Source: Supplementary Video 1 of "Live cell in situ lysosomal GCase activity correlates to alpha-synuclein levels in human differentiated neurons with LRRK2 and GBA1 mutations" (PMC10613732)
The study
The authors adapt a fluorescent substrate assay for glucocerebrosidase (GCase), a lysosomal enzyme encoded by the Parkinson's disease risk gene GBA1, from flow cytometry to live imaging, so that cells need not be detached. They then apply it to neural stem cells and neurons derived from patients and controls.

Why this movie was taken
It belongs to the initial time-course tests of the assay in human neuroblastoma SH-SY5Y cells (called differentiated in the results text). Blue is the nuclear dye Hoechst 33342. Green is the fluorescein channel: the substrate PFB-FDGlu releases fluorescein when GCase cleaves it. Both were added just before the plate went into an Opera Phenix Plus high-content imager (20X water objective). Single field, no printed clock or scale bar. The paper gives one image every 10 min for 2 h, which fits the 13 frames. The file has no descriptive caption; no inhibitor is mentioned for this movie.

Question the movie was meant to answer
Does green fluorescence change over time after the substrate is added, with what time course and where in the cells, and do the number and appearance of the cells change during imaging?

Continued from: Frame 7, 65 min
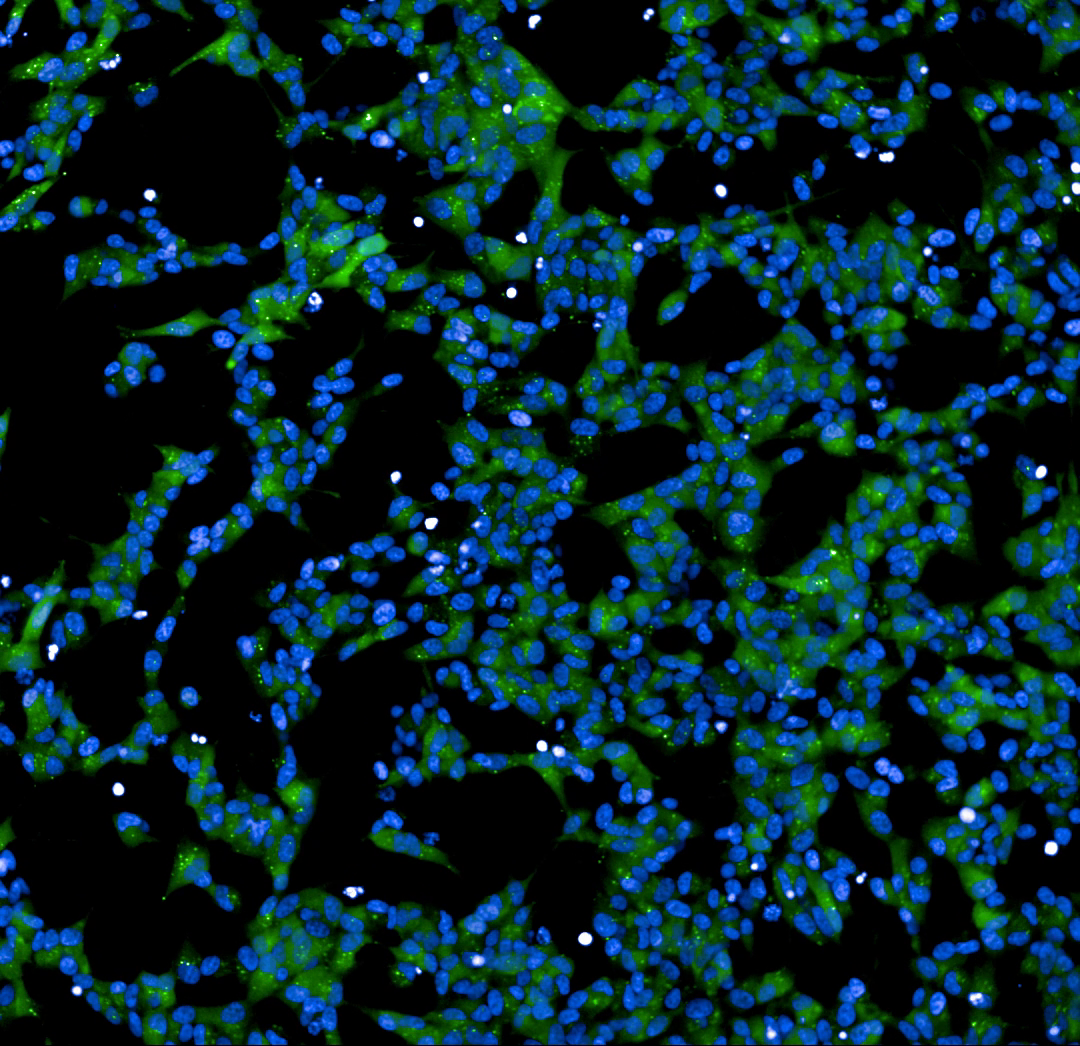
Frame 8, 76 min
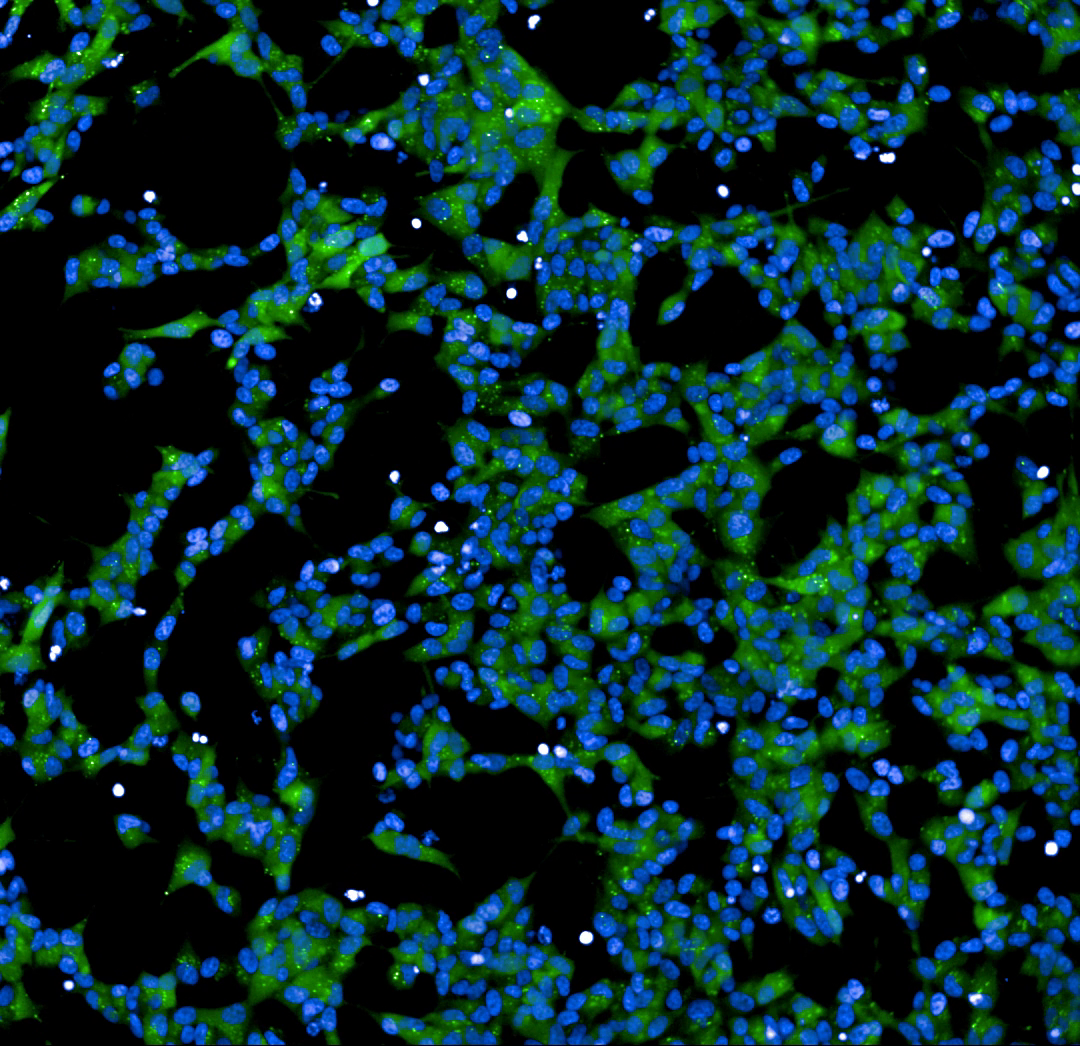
The cells are still turning over substrate at 76 minutes, with another modest gain shared by nearly all groups. Production therefore still exceeds dye loss in most of them, and no population plateau has been reached. The bright upper-left cell again barely changes and has held nearly the same level since 44 min, below the display ceiling, which fits a local balance between production and loss.

The thin cytoplasm bordering the central gap, which held puncta with little haze, now has a slightly stronger haze around them. This supports the vesicles-first, leakage-later sequence, although uptake and direct cytosolic cleavage could add to the haze. Puncta also stand out more in the group of closely aligned nuclei above it. These cells are probably still producing or storing product in lysosomes, so leakage has not emptied that pool.

Attached nuclei keep their arrangement, with no clear division or new wave of death. One nucleus at the tip of a left-central strand becomes shorter and more intensely stained, which could be early condensation or a shift in focus. A loose condensed nucleus near the centre-left drifts again.

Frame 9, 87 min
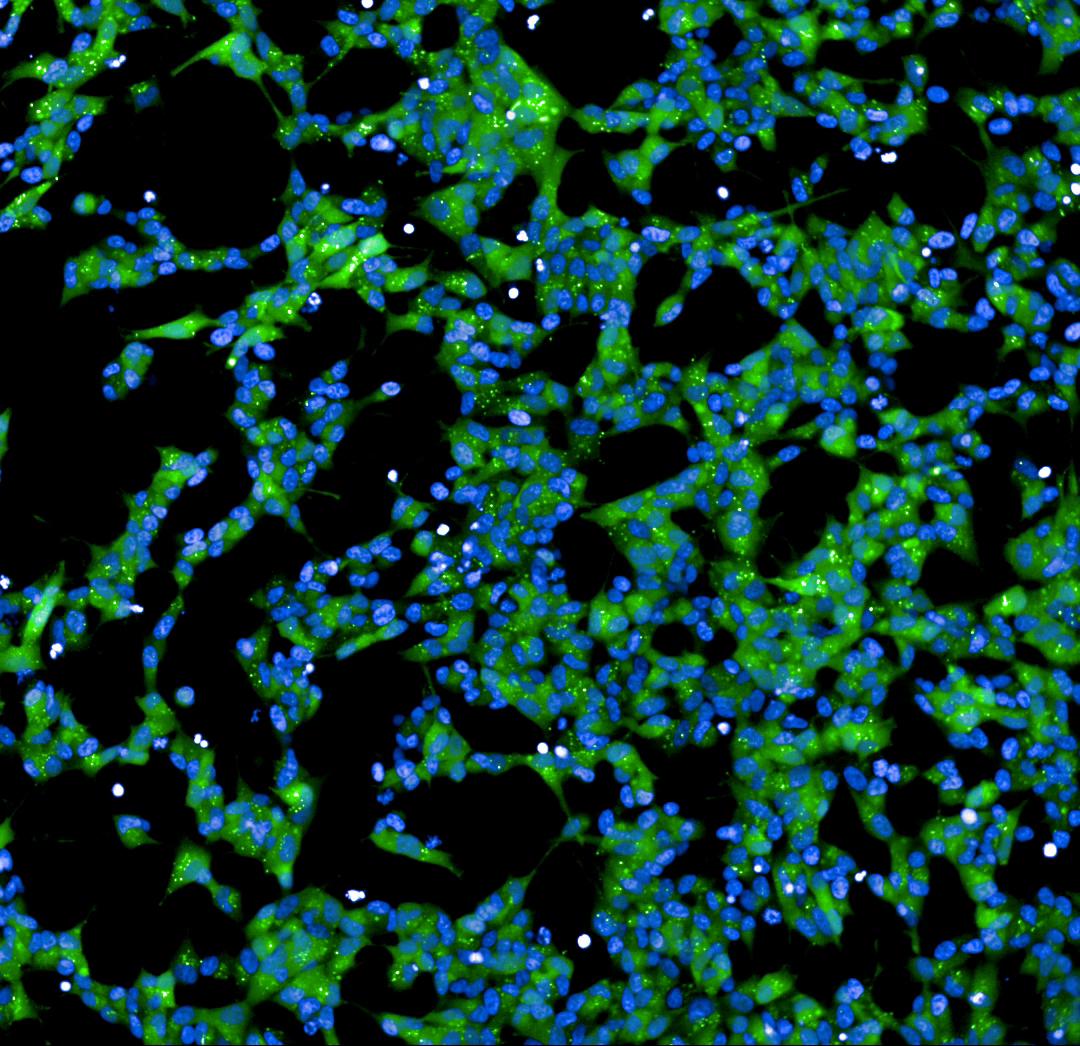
The cells show the largest single rise in fluorescein so far, about a third more signal in the cytoplasm, and it is shared by haze and puncta alike. Bright perinuclear spots now stand out across nearly all groups, including right-central cells that showed mainly haze at 76 min, but the haze rises by nearly the same proportion. Lysosomes therefore still hold visible product while it also collects in the cytosol, which fits continued GCase cleavage, although no inhibitor or lysosomal marker confirms it.

The rise is abrupt and nearly uniform from one region to the next. The bright upper-left cell, level since 44 min, jumps with the rest. An enzymatic burst is unlikely to strike every cell at once and restart one that had levelled off, so much of this step is probably a change in focus or fluorescein detection. Overall Hoechst brightness does not rise with it and nuclei look only slightly sharper. The size of this step should not be read as faster GCase activity.

Fine processes at the edges of the central gap become clearer, probably through the same brightening rather than outgrowth. Attached nuclei keep their arrangement; a compact, spiky nucleus in the right-central group remains undivided, and loose condensed nuclei drift without a wave of death.

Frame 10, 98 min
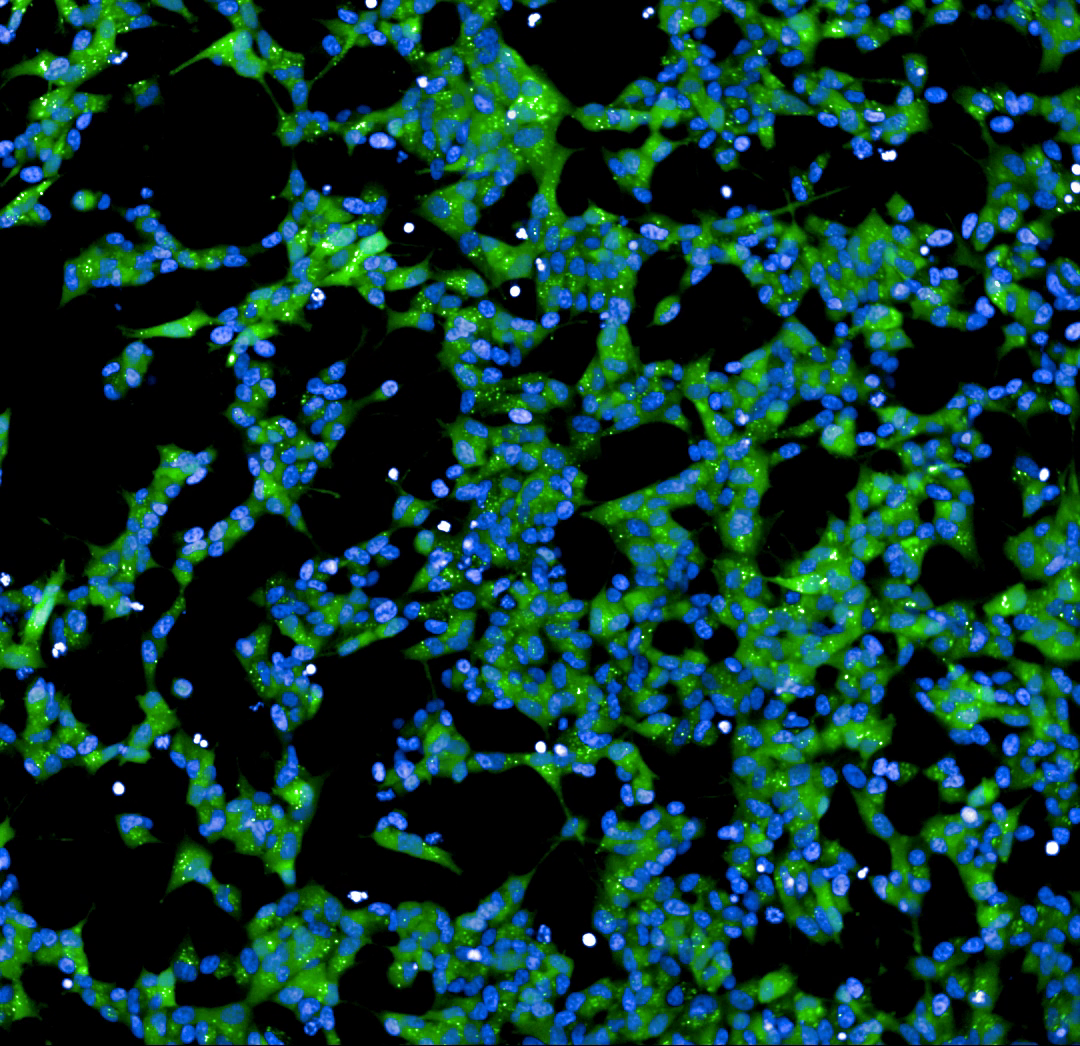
The cells add almost no further product over this interval: mean cytoplasmic signal rises by only about 1%, and both the haze and the number of puncta stay level across the field. Net accumulation has nearly stopped at this sampling, although one interval cannot establish a plateau. The gain at 87 min is kept, so it was not a one-frame flicker, but a lasting shift in focus or detection would also be kept.

The balance hides change within single cells. Some places brighten and others fade by similar amounts, as expected if vesicles move between samples or product is redistributed. Perinuclear puncta stay prominent in the central groups, and some brighten in the thin bridge of cells across the lower-central gap. Lysosomes probably still generate or hold fluorescein while some leaks into the cytosol and is lost from the cells. Neighbouring cells still differ in both pools; retention, uptake and lysosomal pH could create such differences as well as GCase activity.

Attached nuclei keep their arrangement, and the compact, spiky nucleus in the right-central group remains undivided. The condensed nuclei along the bridge were already present, so new death is not evident.

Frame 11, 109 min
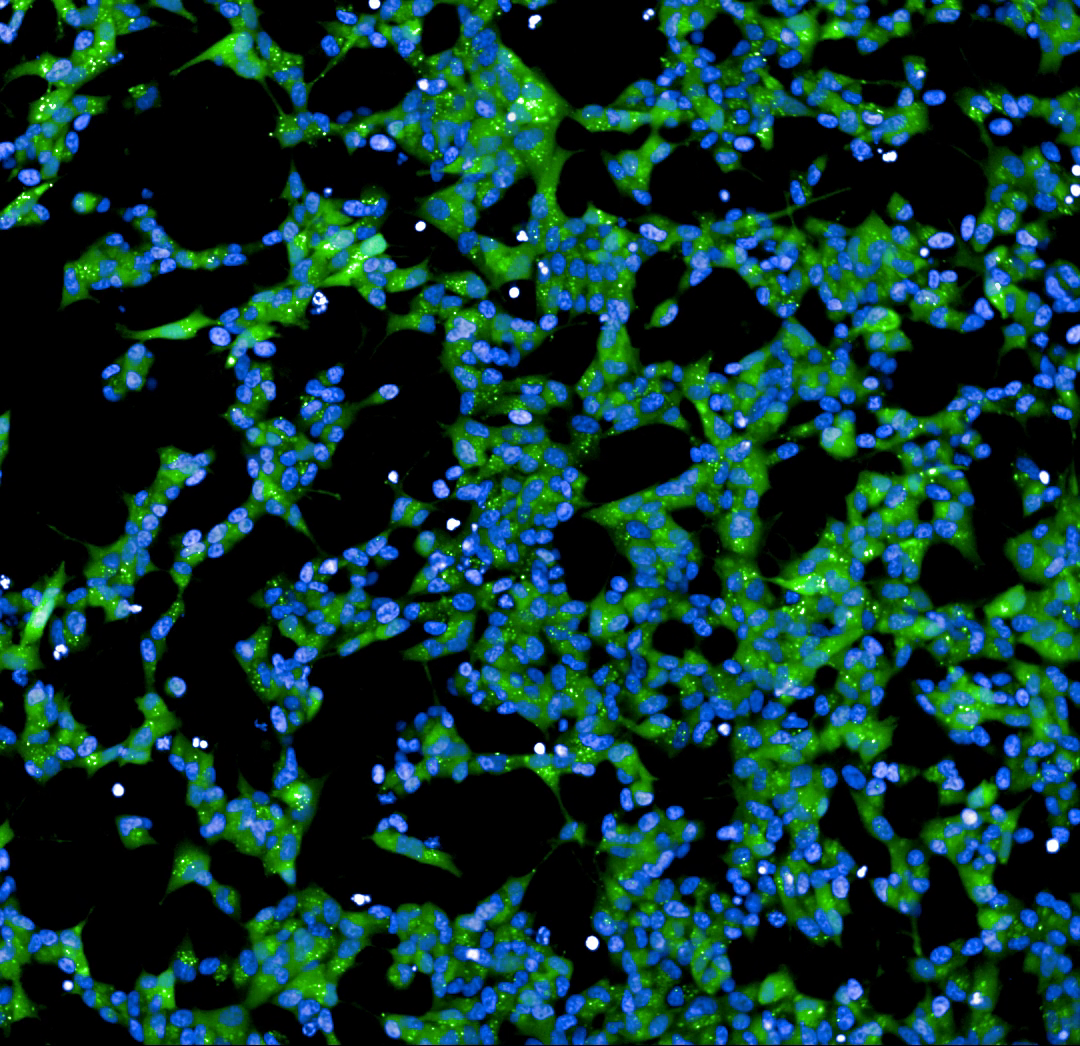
The cells again show almost no net gain in product: mean cytoplasmic signal rises by about 1% and puncta do not become more numerous across the field. This second level interval in a row suggests that production and loss are close to balance, although slower cleavage or falling substrate would look the same.

The left-central strands are an exception, gaining roughly 5%, and their perinuclear spots are crisper and somewhat more numerous. Lysosomes there probably still hold or generate fluorescein. Nuclear texture and thin processes also look sharper there, so focus may explain part of the gain. A fine, dotted process beside a condensed nucleus at the edge of the central group is clearer, which need not mean outgrowth.

Most loose condensed nuclei in the gaps have no fluorescein-filled cytoplasm around them. Dead cells with leaky membranes would fail to retain product, so the signal mostly reports intact cells. Several of these nuclei drift, but attached nuclei keep their arrangement, without clear division or a wave of death.

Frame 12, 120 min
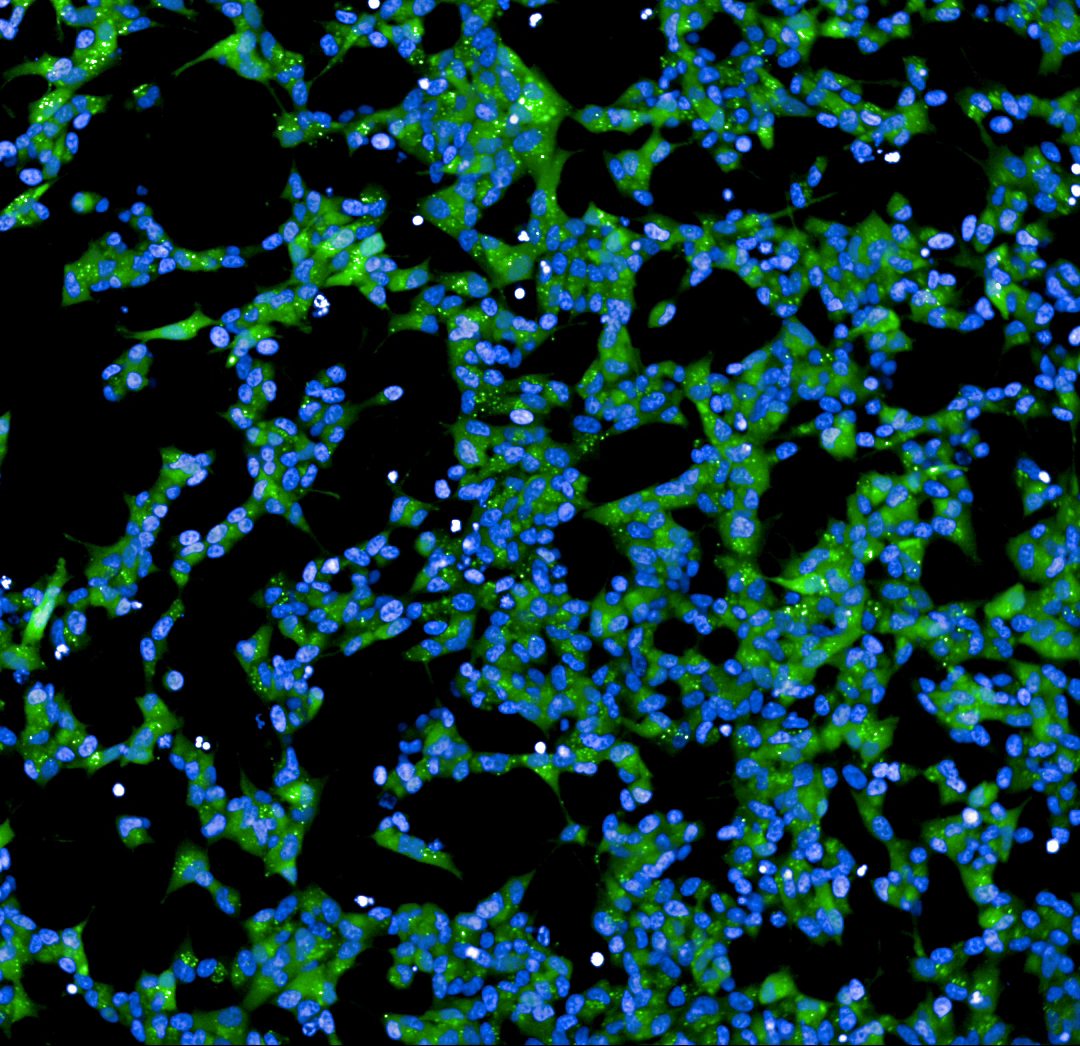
The cells lose some visible product in this last interval: mean cytoplasmic signal falls by about 7%, in every part of the field, while perinuclear puncta persist. After two level intervals, this means accumulation has stopped and loss now slightly exceeds gain, at least in the imaged plane. Dye loss or bleaching, falling substrate supply and slower cleavage could all contribute. The fall is as widespread as the jump at 87 min was, so a thinner or shifted focal plane or altered detection may explain part of it; in the central group the puncta look crisper against less haze. Hoechst keeps rising meanwhile, so the fall is specific to fluorescein. Lysosomes probably still hold product, but stored and newly made fluorescein look alike.

Over the whole series, product appeared first in puncta, then spread through the cytoplasm, with its fastest rise, apart from the abrupt step at 87 min, between 22 and 33 min. The earlier slope is therefore probably the better guide to activity than this endpoint.

Attached nuclei keep their arrangement. The spiky nucleus in the central group and the other mitotic-looking figures have not visibly divided since the start, so mitosis looks delayed or blocked in those cells. Only loose condensed nuclei drift, and two hours of exposure caused no visible wave of death.

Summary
SH-SY5Y cells take up PFB-FDGlu, and GCase in their acidic lysosomes can cut off its sugars to release fluorescein, so signal reflects accumulated product. At 0 min the cells hold almost none, while Hoechst already marks their nuclei. By 11 min many carry perinuclear puncta, as expected for lysosomal cleavage. By 22 min a diffuse cytoplasmic signal joins them, and by 33 min it fills many cell bodies and processes. Fluorescein probably leaks from lysosomes into neutral cytosol, where it glows more strongly, although a cytosolic glucosidase such as GBA2 could contribute. As a share of its highest value, mean cytoplasmic signal is 2% at 11 min, 10% at 22, 30% at 33, 44% at 44 and 72% at 76. It then steps to 97% at 87 min, in puncta and haze alike and in every region, probably largely through a change in focus or detection. It stays level to 109 min and falls about 7% at 120, as if production no longer exceeded dye loss. Attached cells keep their arrangement; loose condensed nuclei, present from the start, drift.

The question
Partly answered. Fluorescence clearly rises after substrate addition, with a lag, its fastest gradual rise between 22 and 33 min, a gentler rise to 76 min, and no net gain after 87 min. The location is also clear: perinuclear puncta first, then cytoplasm and processes, with unlabelled gaps. The late course is less certain, because the step at 87 min and the fall at 120 min are too uniform to be read as enzyme kinetics; the cytoplasm itself is mostly below the display ceiling. The file holds twelve distinct images, the thirteenth repeating the twelfth, so at one image per 10 min the last would be at 110 min rather than 120. Counts of roughly 900 to 1,050 nuclei and 39 to 52 bright condensed ones show no wave of death or clear cell loss, though overlap and Hoechst loading limit their accuracy. Without an inhibitor or lysosomal marker, the movie cannot show that GCase makes the signal.

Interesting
First, neighbouring cells differ greatly. One in the upper-left cluster is already bright at 33 min and holds level from 44 to 76 min without reaching the display ceiling, while a small cluster nearby lags. The difference is certain; its cause (GCase level, uptake, dye retention or lysosomal pH) is not. Single-cell slopes followed by GCase immunostaining, with a preloaded fluorescein control for retention, could separate these.

Second, puncta persist after haze fills the cells, suggesting that lysosomes keep making or holding product while some escapes. I am moderately confident. LysoTracker colocalisation, bafilomycin, selective GBA1 and GBA2 inhibitors, and substrate washout would test it.

Third, at least six nuclei have spiky rosettes, rings or bars of chromatin, as in prometaphase or metaphase, by 11 min, and none visibly divides by the end. Human mitosis normally takes less than an hour and strong excitation light can lengthen it [PMC10620154]; micromolar Hoechst has been reported to arrest cells in G2/M [PMC11468280]. I am fairly confident of the delay, not of its cause, which could also precede imaging. Phospho-histone H3 staining, and division counts in unstained, substrate-free and low-light wells, would separate these.

